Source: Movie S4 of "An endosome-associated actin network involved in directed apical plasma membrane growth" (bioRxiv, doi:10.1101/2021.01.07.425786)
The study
The authors image tracheal terminal cells in living Drosophila embryos. Each cell elongates while a subcellular tube, formed from its apical membrane, grows inside it. They study what late endosomes and actin do in guiding the tube.

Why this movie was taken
To test whether actin near the growing tip is under tension, they cut it with a femtosecond infrared laser (950 nm) in a single z-plane. btl-gal4 drives Utr::GFP (binds F-actin) and, in some cells, CD4::mIFP (plasma membrane and late endosomes). No mutation is described for these cells. The file joins several clips. The opening has three panels, a merge and separate cyan and red channels; which colour is which marker is not stated, but red is probably Utr::GFP. The last is inverted grey, probably Utr::GFP, with panels 'Before cut', 'Cut' and 'Recovery'. Boxes mark the cut: in one test about 1 µm behind the tube tip, otherwise ahead of the tube, in cells with a single or a bifurcated tube. Clock mm:ss, probably restarting in each clip; scale bar 5 µm.

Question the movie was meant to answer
How do the actin, the membrane and the tube behave after the cut, in the short and longer term, and does this differ between single and bifurcated tubes?

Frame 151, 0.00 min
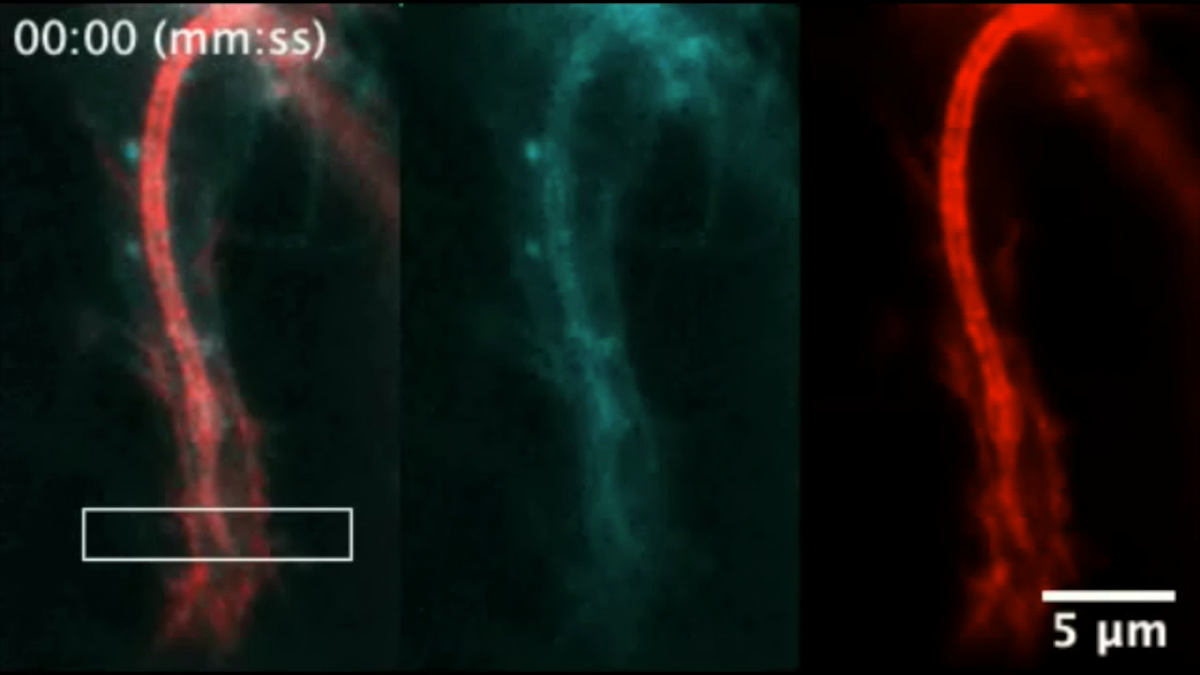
A tracheal terminal cell is building a tube inside its own cytoplasm: as the cell elongates, apical membrane is added to an intracellular tube that must keep pace with the advancing tip. From other work, the apical membrane is sheathed by cortical actin, the basal cortex and filopodia lead outgrowth, and a dynamic actin core lies ahead of the tube (PMC7661041) together with CD4-labelled late endosomes (PMC7429744); this actin is thought to link tube to tip. If it carries tension, cutting it should make the severed ends recoil within seconds; tube position over the following minutes would show whether guidance depends on it.

Here the cell is still uncut and has one unbranched tube. F-actin (Utr::GFP) coats the curved tube densely, its two edges resolving as parallel lines. Toward the tip this sheath gives way to looser longitudinal strands, flanked by cortical actin and ending in a splayed, protrusive front. CD4::mIFP is weaker, outlining the tube and cell surface; two bright puncta beside the proximal tube could be late endosomes, though their position at the cell margin leaves this open. The clip's title says the cut is at the tip of the tube, and the target box spans the whole cell width where the tube signal fades, so cortex and tube will probably be hit as well as the actin between them.

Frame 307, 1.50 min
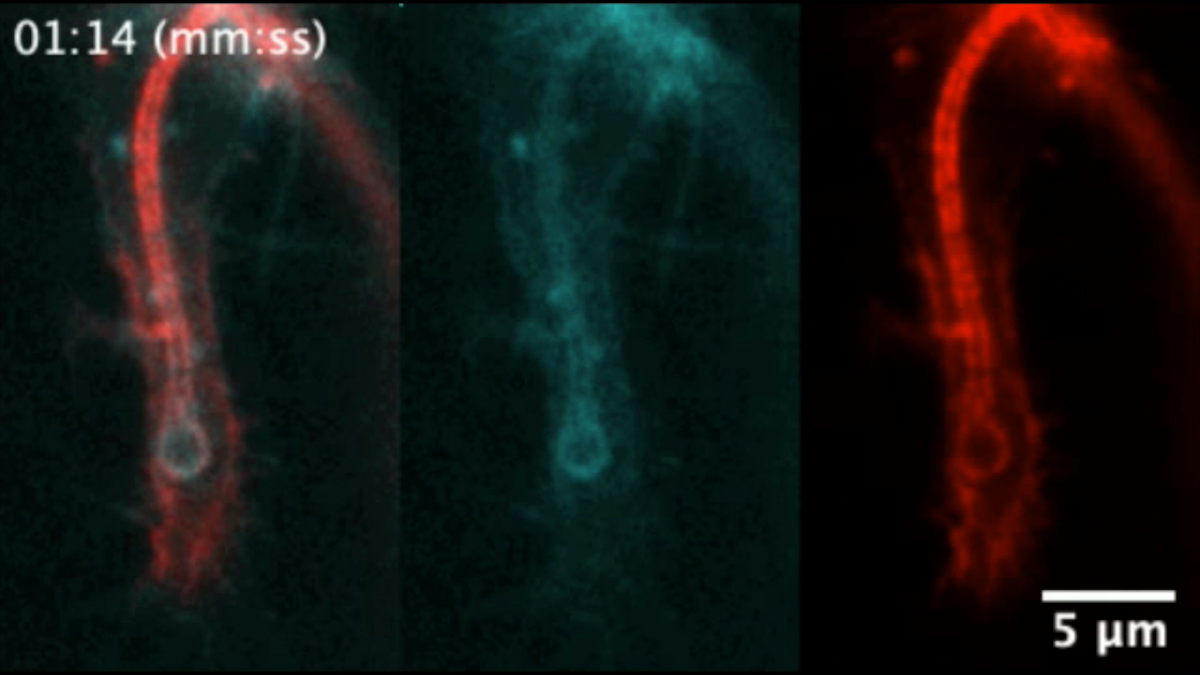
The cut damages the tube end as well as the actin, and the cell then repairs both within about a minute. By 5 to 8 s F-actin is missing from a band matching the target box, leaving an isolated patch at the cell tip. The gap is hardly wider than the box, so large recoil is not evident, and bleaching could account for part of the loss.

By 13 s a CD4::mIFP-lined sphere about 1.6 µm wide appears just ahead of the shortened actin sheath, and it swells to about 2.4 µm by 27 s with little Utr::GFP around it. This is probably the tube's apical membrane ballooning where its actin support was lost, though a damage-induced vacuole is possible. Meanwhile F-actin creeps back along the flanks, reaching more than half its earlier level in the gap by about 40 s.

By 1:14 the sphere is slightly smaller, has moved back about 1 µm or more, joins the tube's parallel walls and carries an F-actin ring. Cortical actin now spans the gap, while the cell tip lies about 2 µm further back. This slow retraction could reflect released tension, actomyosin contraction during repair, or both.

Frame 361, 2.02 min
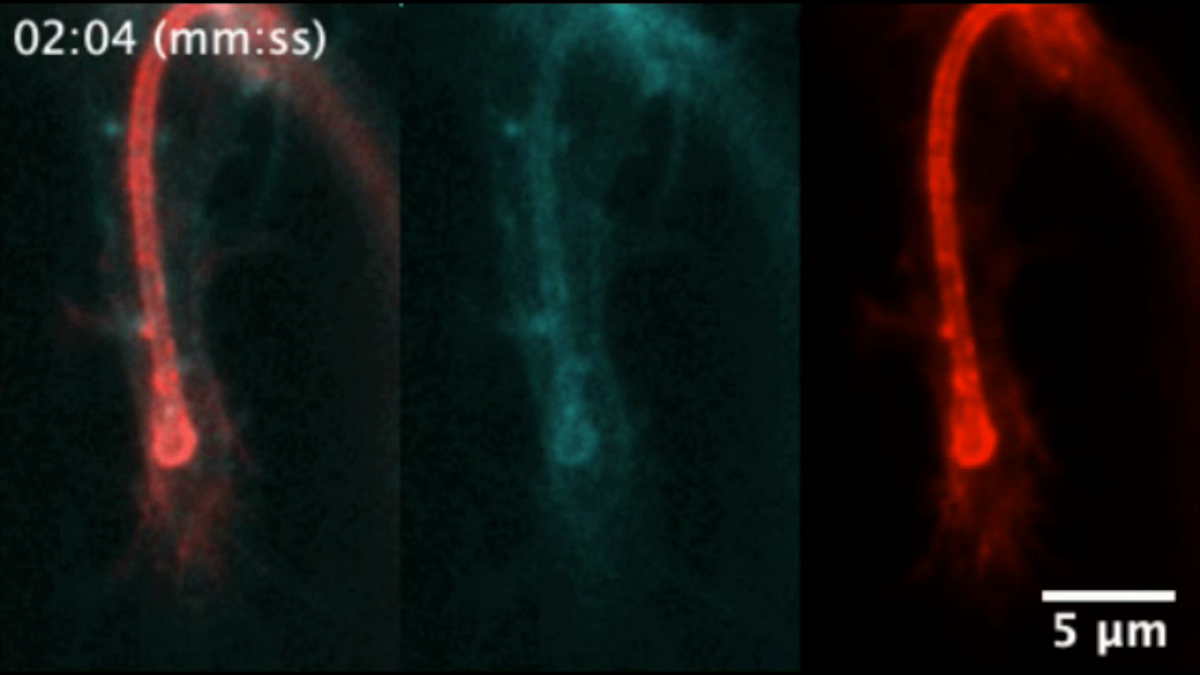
The tube now rebuilds its apical actin coat, most strongly on its swollen end. At 1:14 the bulb carried only a faint F-actin ring and the stretch behind it was sparsely coated. The bulb becomes a teardrop tapering into the tube by 1:44, Utr::GFP then rises sharply, and by 2:04 a thick shell matches or exceeds the older sheath in brightness and joins it without a gap. This continuity favours damaged tube over a separate vacuole. Local nucleation at wounded apical membrane probably drives the rise, perhaps with actomyosin contraction, since the bulb narrows from about 2 to 1.7 µm.

The bulb barely moves, so repair has not yet restored forward growth, and earlier retraction has largely stopped. Ahead of it, the cell tip keeps loose, splayed F-actin with fine protrusions, but no dense link to the tube is evident. Cortical F-actin along the flanks dims as the tube brightens: actin may be redistributing, though a focus shift could contribute.

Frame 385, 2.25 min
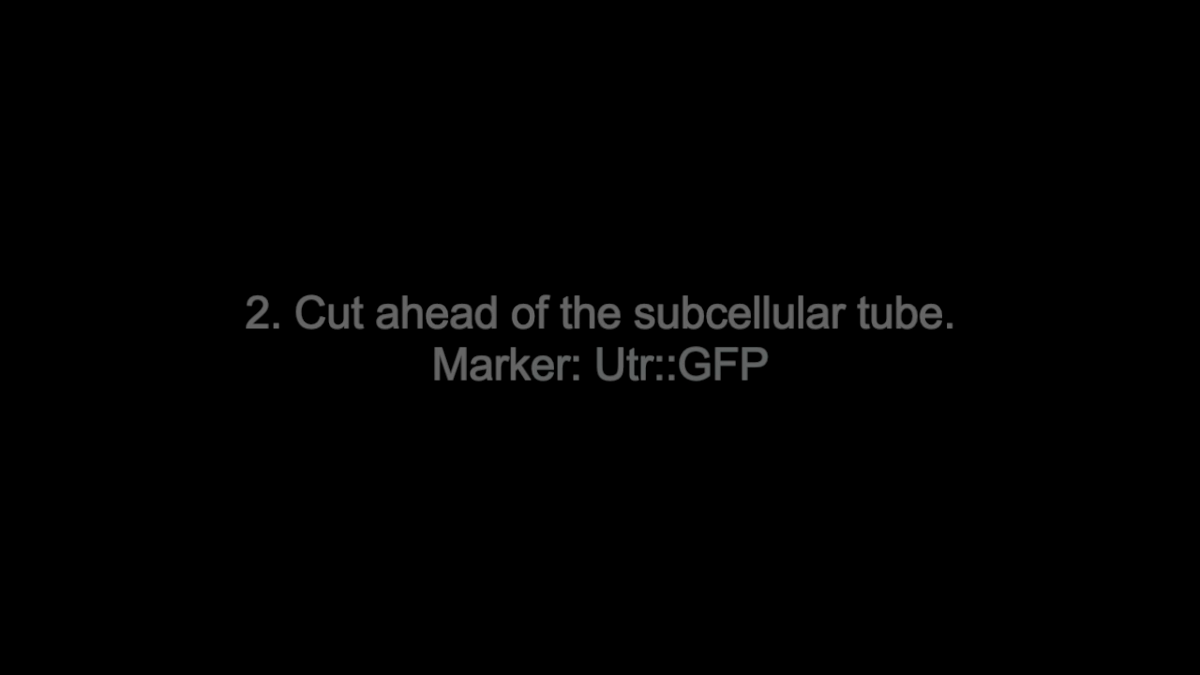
The first cell shows no further response: its F-actin-coated tube end is still swollen and stationary when that clip ends at 2:04, so whether it resumes growth is unknown.

The experiment now moves to a cut ahead of the tube, with Utr::GFP as the stated marker. By contrast, the first cut was aimed at the tip of the tube, so the tube itself was an intended target. Its ballooning and re-coating therefore report mainly injury and repair of the tube, and say little about tension in the actin ahead of it.

A cut in front should spare the apical membrane and test the link between tube and cell tip more directly. If that actin pulls on the tube, the tube should recoil or stall; if it mainly steers, the tube may bend or drift. With only F-actin labelled, tube position must be inferred from its actin coat, and bleaching could mimic severing.

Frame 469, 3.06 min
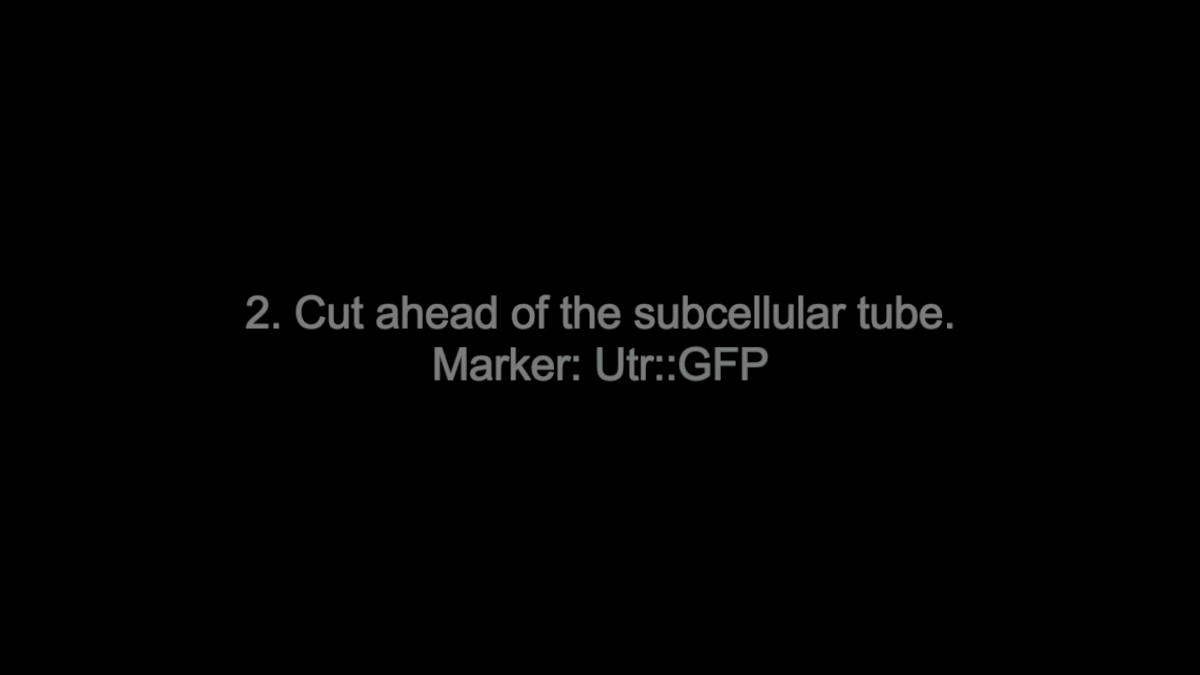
No cell is shown in this interval, only the title for the cut ahead of the tube, so it adds no evidence about how the actin, membrane or tube responds. The first cell's outcome stays open: its swollen, re-coated tube end was last seen stationary, and nothing here shows whether growth resumed.

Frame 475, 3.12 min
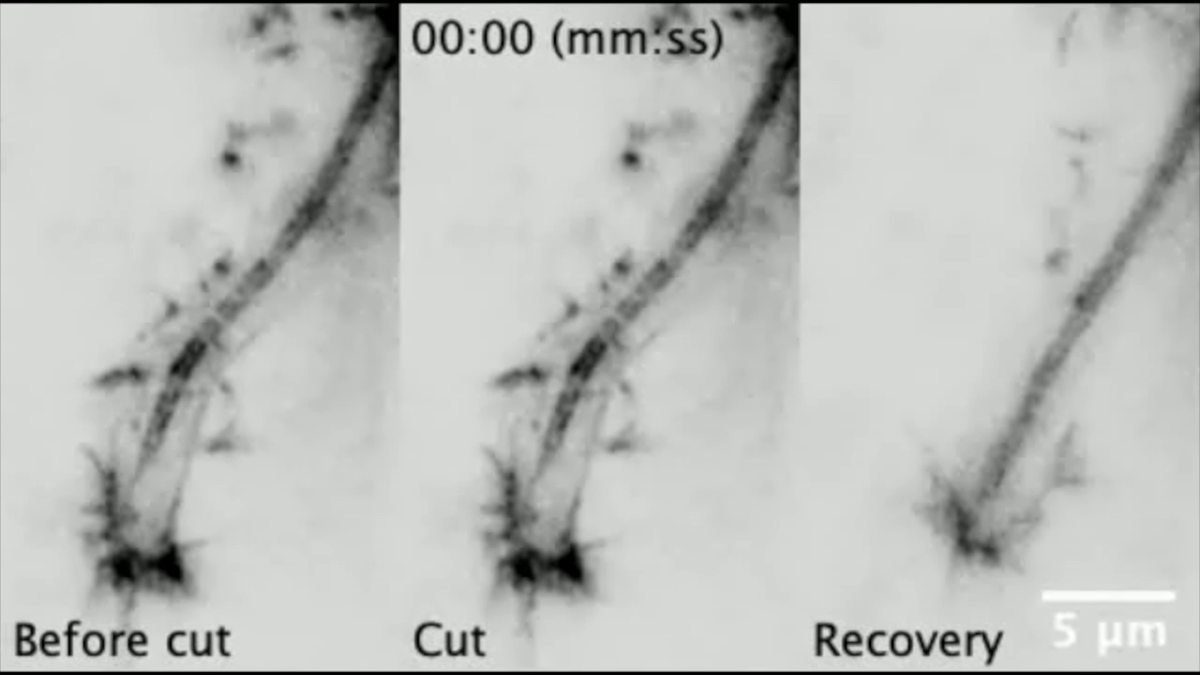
A second terminal cell is shown before any cut response, with a single tube trailing its protrusive tip. At 00:00 the "Cut" panel matches "Before cut", so no severing or recoil can be scored yet. F-actin coats the tube in dense, uneven patches and tapers into a thin strand reaching toward one flank of the tip. Roughly 3 to 4 µm of sparsely labelled cytoplasm separates the coated tube end from two dense F-actin foci at the front, where fine filopodia probe outward. Thin cortical actin runs along both flanks, so a cut here could sever cortex as well as any internal link.

The recovery panel presumably shows this cell later, at an unstated delay. Its tube is straighter and evenly coated, and ends within about 2 µm of a smaller, weaker actin tip. The tube has therefore probably not collapsed, but tube advance and tip retraction could both narrow the gap; bleaching or focus may explain the dimmer tip.

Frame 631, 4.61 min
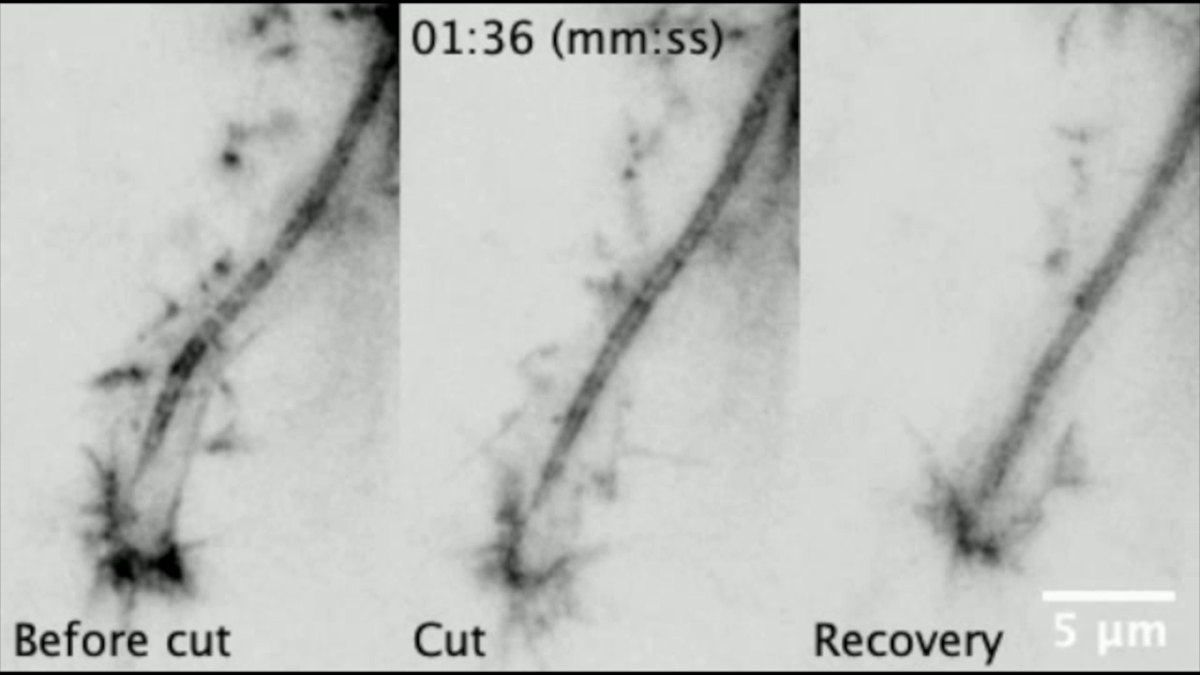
The cut removes F-actin ahead of the tube, and the severed parts separate only slightly, so that actin probably carries little tension rather than strongly holding the tube. By 00:34, within about 4 s of the box, Utr::GFP is lost along both flanks and across the space between tube and tip, over somewhat more than the roughly 1 µm box. The tip foci shift away from the cut by about 0.2 µm relative to the proximal tube, while movement of the tapered tube end is within its normal jitter. Part of the loss could be bleaching, and a single-plane cut may have spared links above or below.

F-actin already re-lines one flank by about 00:41 and both by 00:58, probably by new polymerisation. The actin-coated tube end then lies about 1 to 1.5 µm further forward by 1:36, straighter and pointing at the flank with the strongest recovered actin. Unlike the first cell, this tube shows no swelling. The shift may be resumed growth, or straightening, coat recovery or a focus change. The tip foci weaken and merge, though they were already rearranging before the cut.

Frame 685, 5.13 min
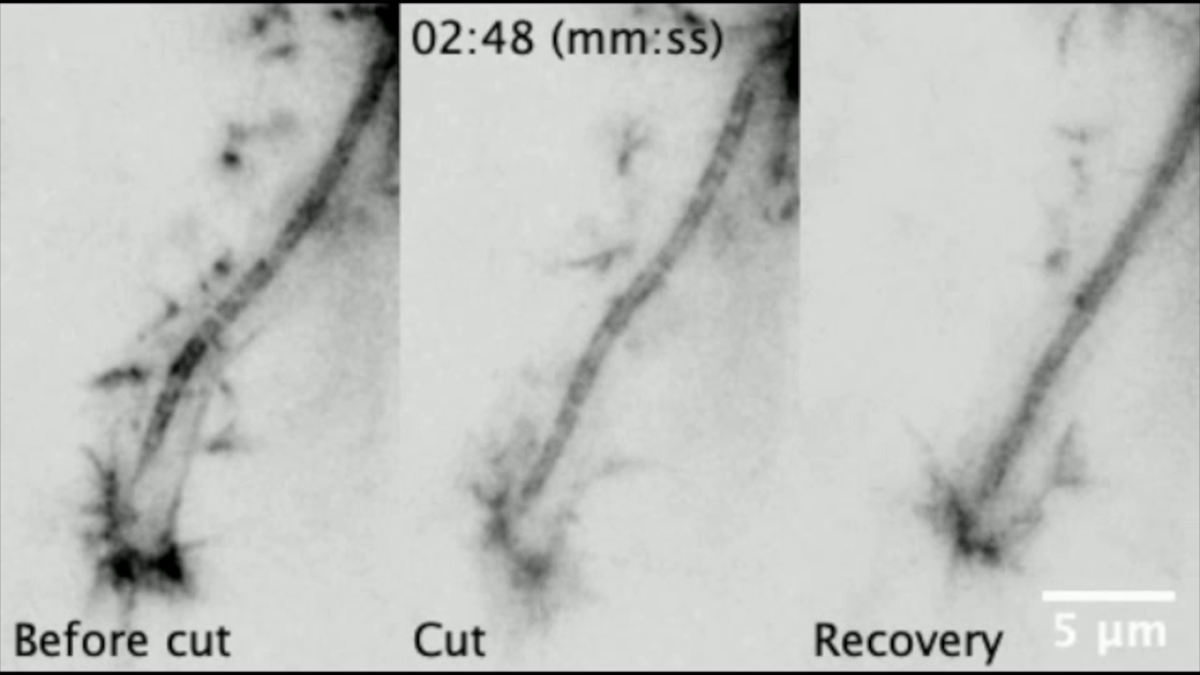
The tube neither springs back nor advances over the next 72 s, while the cell's tip keeps remodelling its F-actin around it. The actin-coated tube end stays within about 0.5 µm of its earlier position, which weakens the idea that the forward shift by 1:36 began sustained growth. No swelling appears, so the apical membrane was probably spared, unlike in the first cell.

F-actin gathers ahead of the tube end on one flank, where the tapering end points, and by about 2:03 a diffuse patch with fine protrusions also occupies the very front, persisting to 2:48. Actin assembly at the tip has therefore recovered, though no dense strand clearly rejoins it to the tube. A thin link may be out of focus.

Gradual dimming of tube and tip together probably reflects bleaching. The tube's slight bend by 2:48 could be elongation against a held end, or tissue movement.

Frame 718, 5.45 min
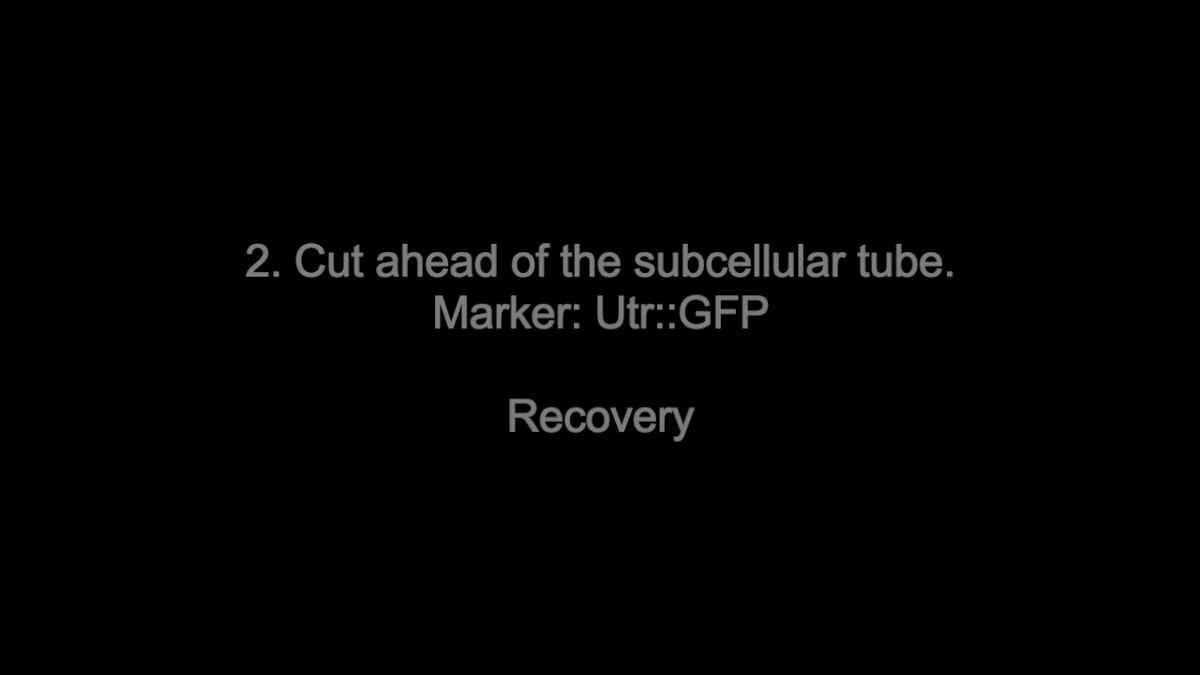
No cell is shown at this point. The second cell's immediate response ends at 2:48 after only a slight separation at the cut, with its tube neither withdrawn nor in sustained advance, and the title announces the recovery phase of the same cut ahead of the tube. This supports the earlier reading that the "Recovery" panel shows this cell at a later stage.

The coming clip should separate two possibilities the first minutes left open. If F-actin reassembling at the tip regains a working link to the tube, the actin-coated tube end should advance along with the protrusive front. If the link stays broken, the tip could extend or turn while the tube stalls, bends or drifts. The small recoil argues only against strong tension across the cut; it does not exclude a guiding role for this actin over longer times. Utr::GFP alone still cannot show whether late endosomes return between tube and tip.

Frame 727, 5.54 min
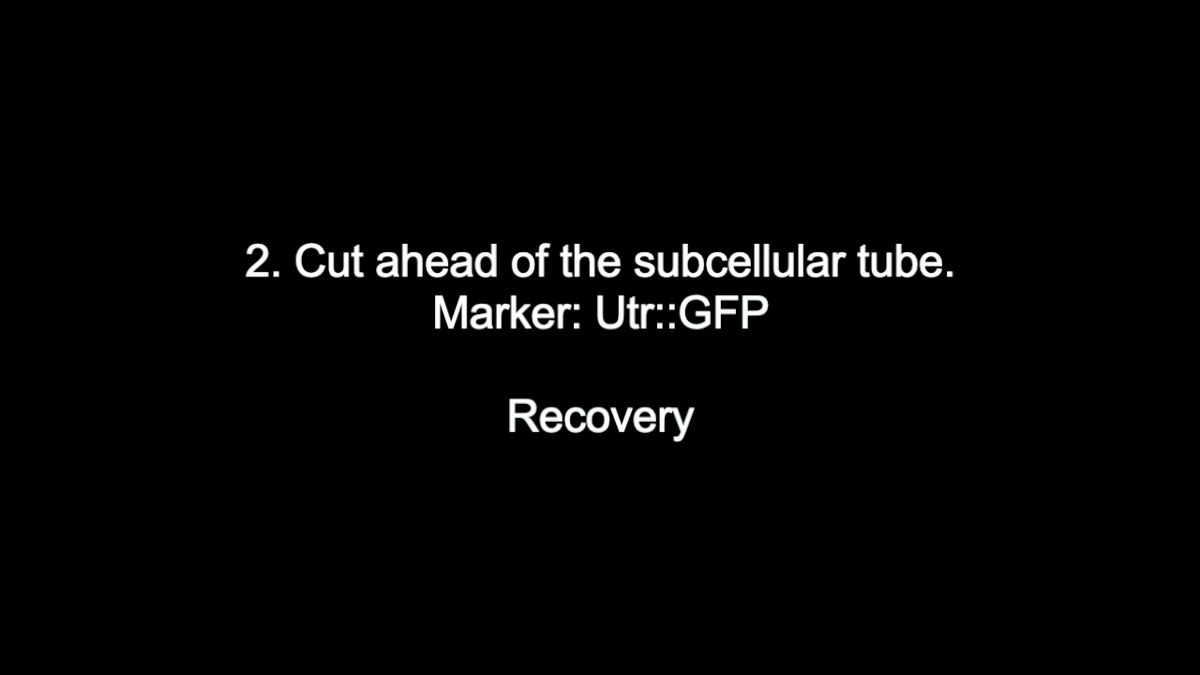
No cell is shown in this interval, only the title of the recovery clip, so the state of the second cell's tube and tip actin is unchanged from what was last seen at 2:48: F-actin had reassembled at the front, while the tube end had neither withdrawn nor entered sustained advance. Whether the tip regains a working link to the tube remains untested. Because the clip is again labelled only with Utr::GFP, it can report the tube's actin coat and the tip's F-actin, but not the apical membrane or late endosomes directly.

